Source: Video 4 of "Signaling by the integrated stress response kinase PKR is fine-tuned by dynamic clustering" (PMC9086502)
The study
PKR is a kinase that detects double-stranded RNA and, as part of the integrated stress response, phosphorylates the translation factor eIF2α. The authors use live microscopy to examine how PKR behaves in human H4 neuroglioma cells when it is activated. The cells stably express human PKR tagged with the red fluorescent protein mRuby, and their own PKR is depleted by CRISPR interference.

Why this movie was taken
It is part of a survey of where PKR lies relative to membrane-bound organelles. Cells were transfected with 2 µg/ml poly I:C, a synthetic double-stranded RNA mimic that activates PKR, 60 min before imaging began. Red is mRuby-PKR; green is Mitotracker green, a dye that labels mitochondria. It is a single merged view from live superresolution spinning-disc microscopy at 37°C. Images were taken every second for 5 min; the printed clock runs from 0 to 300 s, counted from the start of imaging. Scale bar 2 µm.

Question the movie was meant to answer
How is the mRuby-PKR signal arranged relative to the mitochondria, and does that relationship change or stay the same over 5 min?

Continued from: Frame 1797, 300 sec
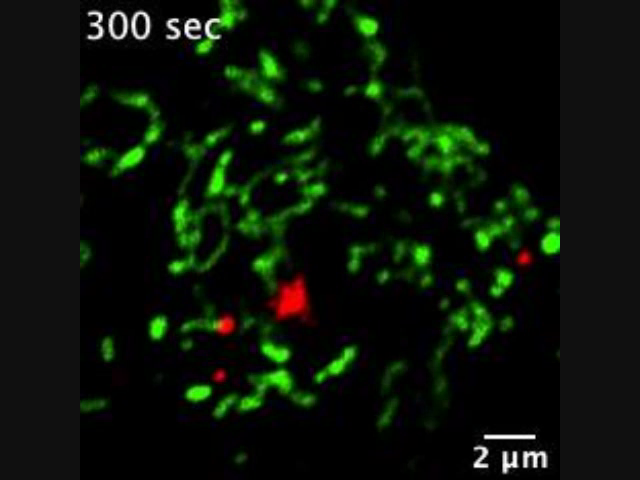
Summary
PKR binds double-stranded RNA in the cytosol. Lining up on one strand lets its kinase domains pair and activate, and active PKR then slows translation through eIF2α. About an hour after poly I:C, mRuby-PKR is already in a few compact clusters at 0 sec, the largest 1.5-2 µm across. The clusters stay separate and compact for 300 sec, and I saw none fuse or spread along a membrane. The apparent areas of the largest and mid-sized clusters shrink by about a quarter, as Mitotracker signal also falls by about a quarter, so bleaching or focus drift is likelier than loss of PKR.

The mitochondria remodel within seconds, with apparent fusion at 44 and 71 s and fission at 65 and 75-78 s, though crossing and focus changes can mimic both. Small clusters touch and leave mitochondria: the dense-network cluster is clear by 93 s, and the mid-sized one by 212 s, before it overlaps a rod tip at 300 sec. The largest cluster keeps a mitochondrion at its side for most of the movie, but the contact fails around 120 s, from 240 to 250 s and after 285 s. The dense-network cluster nearly vanishes at 56-66 s and is lost at 101-110 s, returning each time nearby, probably through focus. The cluster lying clear of mitochondria at the start dims and returns repeatedly until about 150 s, then is faint or absent, probably also out of focus.

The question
MRuby-PKR lies in discrete bodies mostly beside or between mitochondria. It does not coat them or fill their outlines, and most mitochondria have no cluster nearby. This general separation stays the same over 5 min, while individual contacts change. Overlap on the mid-sized cluster at 51 s is gone at 115 s, present at 187 s and back with a rod tip at 300 sec. The largest cluster overlaps mitochondrial signal at 51, 115 and 187 s, but at 300 sec its nearest clear mitochondrial signal is about 0.5 µm away.

Closeness alone is weak evidence of attachment. The largest cluster lies within 0.2 µm of a mitochondrion about 90% of the time, and a disc of its size placed at random in the mitochondria-filled part of this cell does so equally often. The mid-sized cluster is close 87% of the time, against 73-80% by chance, despite changing partners.

The movie answers the arrangement question clearly for this cell and focal plane. It answers partly whether any contact is specific: it shows no stable general recruitment, but cannot exclude a tether at the largest cluster.

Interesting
The largest cluster is blocky at 0 sec, triangular at 142 sec and star-shaped at 300 sec, whereas the mid-sized one stays nearly round. The large body could be gel-like, RNA-scaffolded or several joined units. In other cells, PKR foci contain double-stranded RNA, fuse and split, and hold most of their PKR stably (PMC9388085). I am moderately sure of the shape change, less of its cause, because rotation or focus could contribute. Photobleaching recovery, labelled poly I:C and volume imaging would test this.

One mitochondrion stays near the largest cluster through apparent fission at 65 s, and an upper rod reconnects to it after parting from the network by 253 s. A local tether or trapping by cytoskeleton or ER is possible; confidence in a tether is low, given the interruptions and the chance comparison. Labelling the ER and depolymerising microtubules would test trapping.

The small cluster from the cell's lower edge appears to move inward about 3 µm by 300 sec, partly alongside mitochondria. Flow or contraction is likely, with moderate confidence, since its identity is uncertain when it fades. Tracking inert particles alongside PKR, with and without myosin inhibition, would separate flow from transport.

